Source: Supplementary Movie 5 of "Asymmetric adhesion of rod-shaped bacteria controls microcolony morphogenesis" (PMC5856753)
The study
The authors ask how attachment to the substrate and cell elongation together shape the small colonies that rod-shaped bacteria form on surfaces. They use time-lapse imaging, laser ablation of single cells, force microscopy and simulations, in Escherichia coli and Pseudomonas aeruginosa.

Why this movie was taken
It belongs to the single-cell experiments and follows one E. coli cell pair around division at high time resolution. The movie legend says only E. coli; the matching still figure is of the wild type (MG1655 background). In these assays, diluted bacteria are confined between an LB-agarose pad and a glass coverslip. It is a single phase contrast panel with no fluorescent marker: bacteria appear dark on a grey background. Images were taken every second once the septum (the division site between the two daughters) was visible. The printed clock is in minutes and seconds, from 00:00 to 01:39 (100 frames). Scale bar 3 µm.

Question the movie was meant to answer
How do the positions and orientations of the two daughter cells relative to each other behave around division, and on what timescale?

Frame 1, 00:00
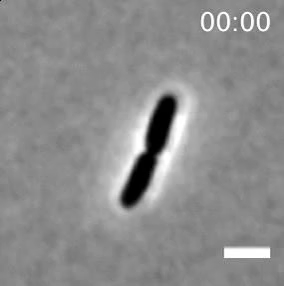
This E. coli cell is at the end of its division cycle: two daughter compartments, each nearly 4 µm long, still sit end to end across a deep constriction, as one chain almost 8 µm long. From other work, FtsZ and its partners direct synthesis of septal peptidoglycan here, amidases then split the shared wall, and the outer membrane closes over the new poles. Turgor pushes outward on the wall throughout, so the septum carries mechanical load until the last wall links are cut. Phase contrast shows only the cell outline, so it cannot tell whether the cytoplasms are already sealed apart or how much wall still joins them.

The pair is confined between agarose and glass, and any adhesion to these surfaces would resist sliding and turning. As the daughters elongate they push against each other and against those anchors, so stress could build up along the chain. The experiment asks whether the daughters reorient when the septal link gives way, and whether they do so gradually, at the pace of growth (minutes), or abruptly.

For now the link appears to hold. The daughters are nearly collinear, but their axes already differ by roughly 10° and the notch looks uneven on its two sides, perhaps a sign of slight bending at the septum.

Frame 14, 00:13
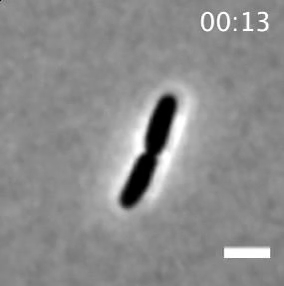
The septal link still holds, but it is not perfectly rigid. The daughters stay end to end and the constriction gets no deeper, yet both cells turn very slowly in the same sense, the more tilted one by about 1° and its sister by about 0.3°. Their new poles slip sideways by about 0.05 µm, mostly in the last four seconds, while the axes stay just under 10° apart. The daughters are therefore not folding at a hinge. They are shearing slightly across the septum, probably because its remaining wall links are stretching or being cut by amidases under a sideways load.

Meanwhile growth continues. The chain lengthens by about 0.05 µm end to end, mainly by advance of one old pole, which is what a doubling time of 20 to 30 minutes predicts. Adhesion and the agarose thus do not stop the chain from elongating, although they may resist it and store stress. This gives the baseline: growth moves the poles by only a few nanometres per second, so a visible turn within a second or two would need another cause.

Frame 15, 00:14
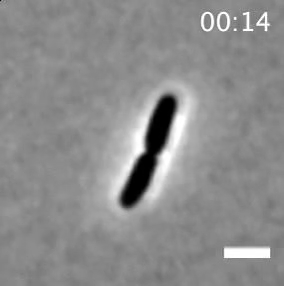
The septal link still holds: over this one second there is no step, the constriction keeps its depth and uneven shape, and the axes keep their bend of just under 10°. The slow shear of the preceding seconds continues at most at the same pace, about 0.01 µm and a tenth of a degree, close to what these outlines can resolve. At a typical doubling time of 20 to 30 minutes the whole chain would lengthen by only about 3 to 5 nm in a second, too little to see here.

The remaining septal wall and the confinement, probably with some adhesion, are enough to hold both cells in place, with no visible jitter of the free poles. Any stress stored at the septum has not yet been released as a large movement, although the slight creep would fit a link that is beginning to yield.

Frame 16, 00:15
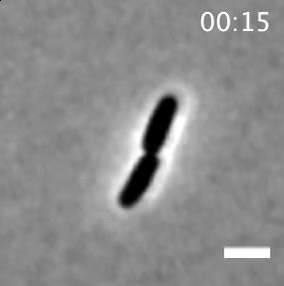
The septal link has probably just given way, at least in part. In one second the daughters' new poles slip sideways past each other in opposite directions, each by about 0.17 µm. Both cells turn about 4° in the same sense, so their axes stay just under 10° apart. The chain has become stepped rather than more bent.

The old poles are not fixed: each swings the opposite way by about half as far, so each rod turns about a point roughly a third of its length from its old pole. That is where a rod pushed sideways at one end would turn if resistance were even along its length. The turn therefore fits a sideways push at the septum against general drag or adhesion, and gives no sign of special anchoring at the old poles.

Elongation could supply only a few nanometres in this second, so growth did not directly drive the step. More likely, growth had slowly loaded the pair, and cutting of the last septal wall links let that stress escape sideways. Drift of the pad would carry both cells together, which does not fit opposite movements. The new poles still appear to touch, and phase contrast cannot show whether some wall or outer membrane still joins them.

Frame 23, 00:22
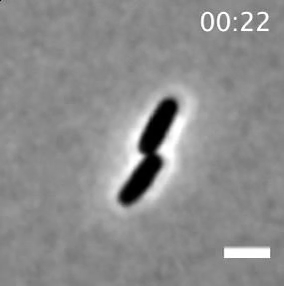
The daughters keep turning and sliding past each other, but more slowly than in the first step. Their new poles separate by about 0.5 µm more over seven seconds, and each cell turns another 6° in the same sense, so their axes still differ by just under 10°. The motion does not simply fade: it slows to about 0.05 µm per second by 00:19, then roughly doubles in pace. The septum now behaves as a sliding contact, although the poles still touch and may retain some envelope link.

Both old poles are also drawn inward, by a little over 0.1 µm each along their own axes, and the pair shortens end to end by about 0.3 µm. Growth would lengthen it by only about 0.03 µm in this time and cannot pull its ends in. This fits release of stored compression: adhesions stretched as the cells elongated could recoil, pushing the daughters side by side. Pressure from the deformed agarose could do the same, and so could an elastic envelope link pulling the cells together, an older proposal for side-by-side alignment on agar (discussed in PMC2818839). The renewed pace probably means that resistance dropped, as adhesive bonds or remaining septal links let go.

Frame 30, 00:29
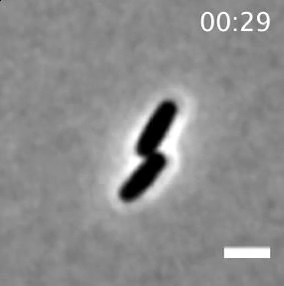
The daughters keep rearranging from end to end toward side by side, now more by sliding bodily past each other than by pivoting. Their new poles slip about 0.45 µm farther over these seven seconds and begin to overlap. The turning becomes unequal: the more tilted daughter turns almost 5° and its sister less than 2°, both in the same sense, so the angle between their axes opens from just under 9° to nearly 12°.

Both old poles move inward by about 0.2 µm, shortening the pair by about 0.45 µm, far more than any change in cell length. Whole cells are therefore being carried along the surface, so the adhesions must yield or let go.

The motion comes as a surge that dies away. The new poles slip at about 0.1 µm per second until 00:26, then at less than a third of that. This sharp slowing fits stored stress that is largely spent, or cells that meet new resistance once their poles lie alongside each other. The poles still touch, and a remaining envelope tether cannot be excluded.

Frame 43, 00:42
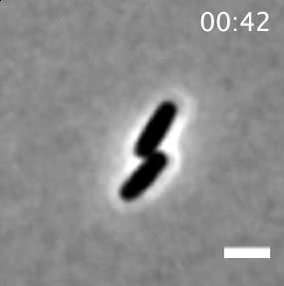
The daughters' rearrangement has run down to a slow creep. Their new poles slide only about 0.17 µm farther past each other in these 13 seconds, about 0.013 µm per second or a fifth of the previous interval's average, with no new jump. Each cell turns by less than a degree, so their axes still differ by nearly 12°. Each old pole creeps inward by about 0.07 µm, shortening the pair by 0.15 µm, so the overlap increases slightly.

The motion now looks like a damped relaxation, in which most of the readily released stress has been spent and remaining adhesions, drag and contact between the poles balance much of what is left. A residual envelope tether could also be holding back the slide. At typical growth rates the two cells together would add only about 0.05 µm, and would lengthen rather than shorten the pair, so growth does not explain this creep. The pair is in a stepped, partly overlapping arrangement, far from fully side by side.

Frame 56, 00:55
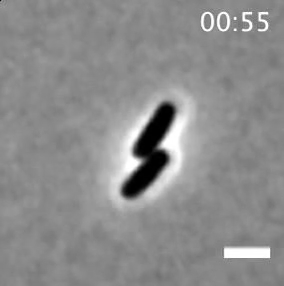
The daughters slip abruptly a second time. For ten seconds they only continue the slow creep, about 0.01 µm per second with hardly any turning. Then, between 00:52 and 00:54, the new poles slide about 0.17 µm farther past each other, roughly eight times faster, and the pair shortens by about 0.15 µm. The movement is almost pure translation along the cell axes. The more tilted daughter does most of it, advancing about 0.11 µm against 0.04 µm for its sister, and by 00:55 the slip has stopped. Over the whole interval the pair shortens by 0.25 µm.

A steady creep broken by a two-second slip is not what a simple spring damped by fluid drag would do. It fits adhesive bonds, or friction between the poles or against the agarose, that hold and then yield together under remaining stress; breaking of a last envelope strand could look the same. The unequal advance suggests that the resistance gave way mainly under the more tilted cell. Growth would add only about 0.05 µm over the whole interval and would lengthen the pair, so it cannot supply the slip directly. The poles still touch.

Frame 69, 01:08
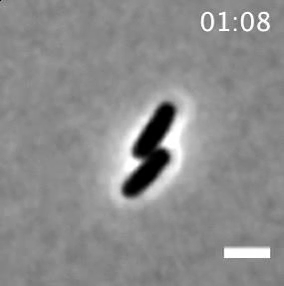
After the slip the daughters return to a slow creep, and nearly all of it belongs to one cell. Over these 13 seconds the more tilted daughter moves about 0.1 µm along its own axis, pushing its new pole slightly farther past its sister, while the sister's old pole stays almost still. The new poles advance past each other by about 0.13 µm in all, much of it in small slips between 01:01 and 01:04 and very little in the last four seconds. Neither cell visibly turns. Both poles of the moving cell shift the same way, so it is translating rather than just elongating, although each shift is only slightly larger than these outlines can resolve.

This asymmetry suggests that the two cells are held unequally, probably by adhesion or friction, with the sister now better anchored. Contact between the poles, a residual envelope tether or depleted stress could also explain the slowing. After the abrupt slip at 00:52, I would not call this the endpoint. The pair remains stepped and partly overlapped, showing that the link's probable failure did not by itself carry the daughters fully side by side.

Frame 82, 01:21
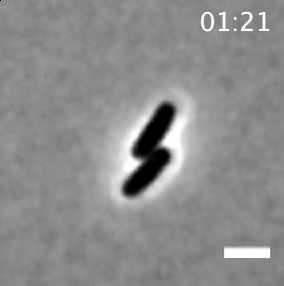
The daughters' slide now fades to about the pace of growth. Neither cell turns and the stepped, partly overlapped arrangement persists with axes about 11° apart, but the new poles still advance past each other by about 0.1 µm in these 13 seconds. The cells' own lengthening accounts for roughly half of that, about 0.05 µm together, as expected at a doubling time of 20 to 30 minutes. The rest comes mainly from the more tilted daughter, whose old pole still creeps inward by 0.03 to 0.04 µm, while the sister's old pole stays in place. The one-sided creep therefore continues, but more slowly.

With no further jump, a near balance of forces becomes more likely. The remaining stress probably only just exceeds what adhesion, friction between the poles or a residual envelope tether can resist. Most of the reorientation took about 40 seconds, from the step at 00:15 to the slip ending at 00:54. Further change may have to wait for growth to reload the pair over minutes, although another slip is still possible.

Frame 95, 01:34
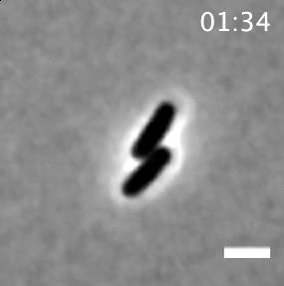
The daughters' old poles now stay in place while the cells keep growing between them. Over these 13 seconds neither cell turns, their axes still differ by about 11°, and the end-to-end length changes by no more than 0.01 µm. The new poles advance past each other by about 0.04 µm, and the two cells together lengthen by about 0.03 µm, close to typical elongation. The sliding left over from division has therefore faded below what these outlines resolve, and growth alone could supply the remaining movement, extending each new pole along its sister.

A force balance at the outer ends is the simplest reading. Adhesion, friction between the touching cells or a residual envelope tether could each maintain it. Stillness of the old poles does not prove that stress is gone, since the pair moved almost as little before the step at 00:15.

In this pair, then, an abrupt step of about one second opened a halting slide lasting tens of seconds, much faster than a generation of growth. It left the daughters offset, not fully side by side. Later growth would probably reload the contacts over minutes.

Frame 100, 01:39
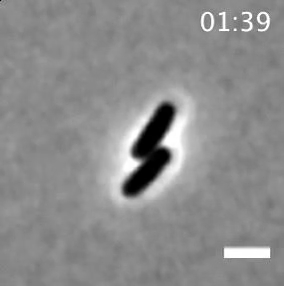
The daughters keep their stepped, partly overlapping arrangement through these last five seconds: neither cell turns, both old poles hold, and the new poles remain in apparent contact. The only change is about 0.02 µm of further overlap, which matches the lengthening expected of the two cells together and fits continued growth, although so small a shift is at the limit of these outlines.

The old poles have now stayed in place for nearly 20 seconds, so a force balance remains the best reading. The movie ends without showing what maintains it: adhesion, friction between the cells and a residual envelope tether would all look the same here. Cutting any remaining tether, or comparing cells with weaker adhesion, could help separate them. Whether later growth pushes this pair farther side by side lies beyond this recording.

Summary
A dividing *E. coli* cell joins two growing rods end to end until the septal wall is cut, while confinement and probably adhesion resist their movement. From 00:00 to 00:14 this pair stayed almost collinear across a constriction of constant depth, lengthened by about 0.05 µm and began to shear very slightly. Between 00:14 and 00:15 the new poles slipped 0.33 µm past each other, probably as the septal link failed at least partly. The daughters then turned and slid, with a second surge from about 00:20 to 00:26, and fell to a slow creep. A second abrupt slip, 0.17 µm, came between 00:52 and 00:54. The creep then faded, and from about 01:21 to 01:39 the old poles stayed in place while growth alone could account for the small remaining advance of the new poles.

From 00:14 to the end the daughters turned about 14° and 16° in the same sense, and the pair shortened by 1.3 µm end to end. Growth, with a doubling time of about 20 to 30 minutes in these cells, is too slow and acts in the wrong direction to drive this shortening directly. Growth more likely stored stress in adhesions or the agarose beforehand, and division released it. An elastic envelope link pulling the daughters together is another candidate. Force, adhesion and the septal link were not visible, so the mechanism remains inferred.

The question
The movie clearly answers how this pair moved and how fast. The daughters changed from nearly collinear to side-stepped, with an abrupt onset within one second (00:14 to 00:15). About two thirds of all the slip was complete by 00:27, and nearly nine tenths by 00:54. Both cells rotated the same way, so the angle between their axes opened only from about 8° to 11° while their positions changed greatly. They did not become fully side by side.

The answer is only partial for division in general, because this is one pair. In other work, 95% of wild-type *E. coli* daughters on LB agar slid side by side, and a different gel made this rare (PMC2818839), so the surface matters. The movie cannot show when the septum separated or which force moved the cells.

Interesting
1. In the first second each daughter turned about a point one third of its length from its old pole, its old pole swinging back half as far as its new pole moved. A rod pushed sideways at one end against even resistance would do this. I am confident of the movement, moderately of the reading: a sideways push at the septum, with no special anchoring at the old poles at that moment. Traction force microscopy at one-second intervals could test it.

2. Slow creep was broken by a two-second slip at 00:52, mostly in the more tilted daughter. Adhesive bonds, friction or a last envelope strand may have held and yielded. I am confident of the slip but unsure of the cause. In the same study's colony movies, the ∆4adh strain (by its name, lacking four adhesins) also brings its first daughters side by side, so those adhesins are probably not the only driver. One-second imaging of many wild-type and mutant pairs, with an envelope label and varied agarose stiffness, could separate these.

3. The pair sheared by about 0.05 µm before the step, in the same sense and faster in the last seconds. This may be the septal wall yielding before it fails. My confidence is moderate, since the shift is small but steady. A septal wall label, or a mutant with slowed amidases, could show whether the creep follows wall cutting.

